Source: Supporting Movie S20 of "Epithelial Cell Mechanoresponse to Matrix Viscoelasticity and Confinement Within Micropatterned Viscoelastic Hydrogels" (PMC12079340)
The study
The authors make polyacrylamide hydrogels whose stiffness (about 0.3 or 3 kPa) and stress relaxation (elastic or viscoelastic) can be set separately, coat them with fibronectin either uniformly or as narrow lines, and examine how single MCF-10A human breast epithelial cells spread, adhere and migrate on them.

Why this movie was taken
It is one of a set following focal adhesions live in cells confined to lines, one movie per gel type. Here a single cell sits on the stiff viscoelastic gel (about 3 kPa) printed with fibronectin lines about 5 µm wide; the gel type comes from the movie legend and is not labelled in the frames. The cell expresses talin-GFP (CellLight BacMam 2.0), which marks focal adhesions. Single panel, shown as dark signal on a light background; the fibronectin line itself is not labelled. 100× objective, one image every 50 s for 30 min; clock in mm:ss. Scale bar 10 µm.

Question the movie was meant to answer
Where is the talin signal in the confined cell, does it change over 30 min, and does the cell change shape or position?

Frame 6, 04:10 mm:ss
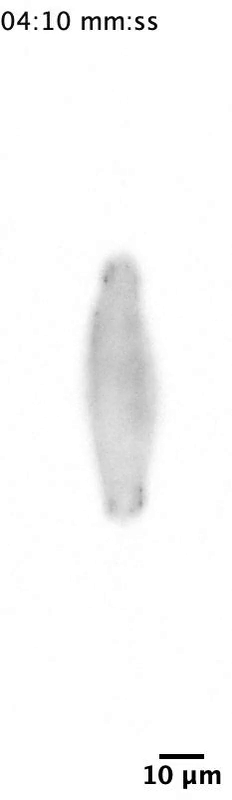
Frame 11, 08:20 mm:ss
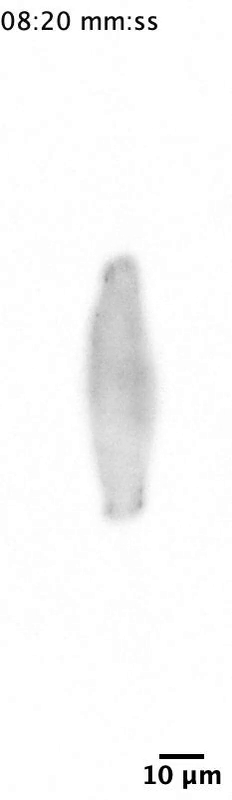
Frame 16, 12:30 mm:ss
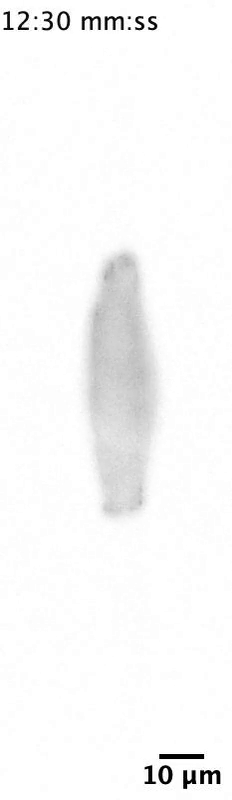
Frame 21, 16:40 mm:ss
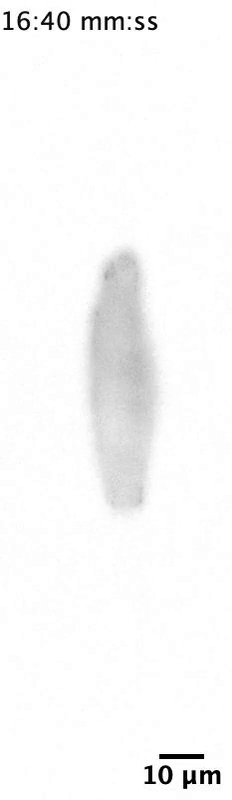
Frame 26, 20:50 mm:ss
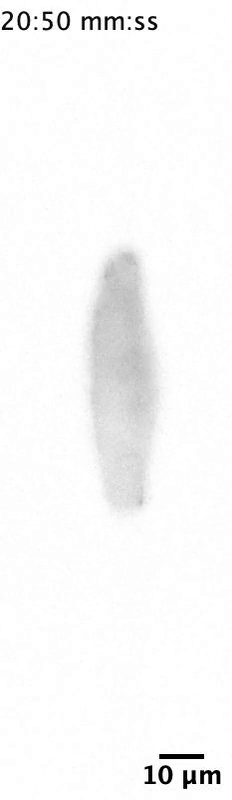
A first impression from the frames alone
The rear adhesion dissolves from its inner side, and its outermost bead gains talin before release. Seen: the streak loses its inner beads first. From about 16:40 to 23:20 one spot at the extreme outer corner becomes more distinct while its neighbours and the surrounding cytoplasm fade. Established: adhesions sliding at a retracting edge are commonly described as adding material on the inner, cell-body side and dissolving on the outer side, which is the reverse order. Inference: load may concentrate on the last bead and reinforce it through talin and vinculin. Alternatively, the inner beads may lose their actin link first. Bleaching alone would not make one spot gain contrast, though local focus could contribute.

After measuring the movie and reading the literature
The last rear anchor outlasts its inner neighbour
In the one cell where this could be tested, as one end pulls back along a narrow line the inner of two anchoring beads fades first and the other stops fading for about ten minutes, but there is no solid sign that it gains protein.

What could not be tested comes first: there is no force reading, no raw data and no second cell with a two-bead rear streak. The one available test of the claimed talin gain, the bead's own brightness, came out against it.

A breast epithelial cell on a narrow fibronectin line slowly gives up one end. The first reader proposed that the talin streak there dissolves from its inner side while its outermost bead gains talin before letting go. The first half holds in 1 of 1 cell; the second is not shown.

The streak is two beads about 2.8 µm apart that stay still for most of the recording. Both lose talin. The inner one drops below three quarters of its peak 3-4 minutes earlier; at half the lead is only 0-3 frames, and by frames 18-21 both are down to about a third. Then they part: the inner bead fades out, the outer one stops fading. They may be two adhesions rather than two ends of one.

Corrected for bleaching, the outer bead's brightness is flat from frame 18 to 31 (54.6 then 55.1, P=0.88), and its peak height mostly recovers from a brief dip. Its contrast rises because the cytoplasm beside it dims. If that cytoplasm lies over the bead, subtraction implies a real gain of 40-85%; if not, none. The video cannot decide. General refocusing is unlikely, since edges and bead width did not sharpen.

The bead was not the outermost part: the opposite corner and the tip extended further and withdrew first. Fading halts at frame 19 (interval 17-21), which tempts one to think of load passing to the last anchor. But one advancing-end bead levels off at the same frame, while another there fades faster, so the timing is neither unique nor cell-wide. After frame 31 the bead moves inward with the edge, like sliding rather than release in place.

In the stiff elastic line movie a last rear bead also persists, making 2 of 2 moving confined cells, but its partner is nearly as bright until frame 31 and no jump follows the partner's loss.

The paper says adhesions disassemble on one side and offers a motor-clutch account; Fig. 4 and the supplement's text show no finer analysis. Sliding adhesions that lose vinculin after a traction burst are published. What is left as new is the bead order and the halt, in one cell. My reading is ordinary uneven disassembly with one longer-lived bead; cause and mechanism are untested.

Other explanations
1. Talin reinforcement on the last loaded bead (about 15%).
- For: loss stops at frame 19 (CI 17-21), near the left corner's collapse (frames 16-21); annulus and DoG then rise.
- Against: no raw gain. A leading-end bead (top0) also levels off at frame 19 (CI 14-24; -1.27 to +0.03), so the timing is not unique; a second (top1) does the opposite, fading faster after frame 17 (+0.25 to -0.62), so the levelling is not cell-wide either. S19 shows no jump in the surviving bead when its partner vanishes: 63, 75, 58, 71 at frames 31, 33, 35, 37. The source sees no change of adhesion area across gels and suggests no reinforcement (fixed 2D cells, so indirect). Force: not measured.

2. Two separate adhesions with different lifetimes, so 'direction of dissolution' does not apply (about 10%, compatible with the main reading). For: distinct maxima from frame 1 that keep their positions. Against: signal between them is continuous early (74-80 against peaks of 82-85 at frame 2).

3. Focus or bleaching alone (about 5%). Against: beads 2.8 µm apart diverge; edges and bead width do not sharpen. A local tilt at the rear cannot be excluded.

4. Reversed polarity of a sliding adhesion: not a fair comparison, since the streak does not slide before frame 31.

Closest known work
Nearest opened: PMC12079340 (source): same movie, one-sided disassembly and force per clutch. Left as new: only the bead order in one cell and the ten-minute halt of one bead.

PMC11217342 (passages opened): optogenetic KANK1 recruitment causes centripetal sliding with vinculin loss within about 10 min, after a traction burst. Same: late inward movement of a fading adhesion. Differs: induced, vinculin, HT1080 cells; no persistent outer bead in the passages read.

PMC12494029 (passages opened): traction and FAK activity oscillate in high-tension adhesions before disassembly. Differs: fibroblasts on pillars, no bead order in the passages read.

PMC10957975 (passages opened): Tpm3.2 layer and microtubules promote disassembly and tail retraction. Differs: no order of loss in the passages read.

PMC11062138 (review, passages opened): stick-slip clutch migration on 1D lines, citing Hennig 2020 (PMC6941913, not opened). Differs: end-level forces.

PMC8007706 (not opened; abstract): inward-sliding adhesions with mutant integrin.

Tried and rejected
Four definitions of bead signal: raw aperture and body-referenced show no gain; annulus and flank do. Gaussian fits were too noisy for volume; their amplitude shows a dip and recovery. Leading-end beads as internal controls disagree with each other: one levels off at frame 19, one fades faster after frame 17. A load-transfer jump in S19 was looked for and not found. S15 edge adhesions were viewed, not scored. Ten searches found no report of the same order within a rear adhesion; they match titles and abstracts only, so this is weak evidence of absence.

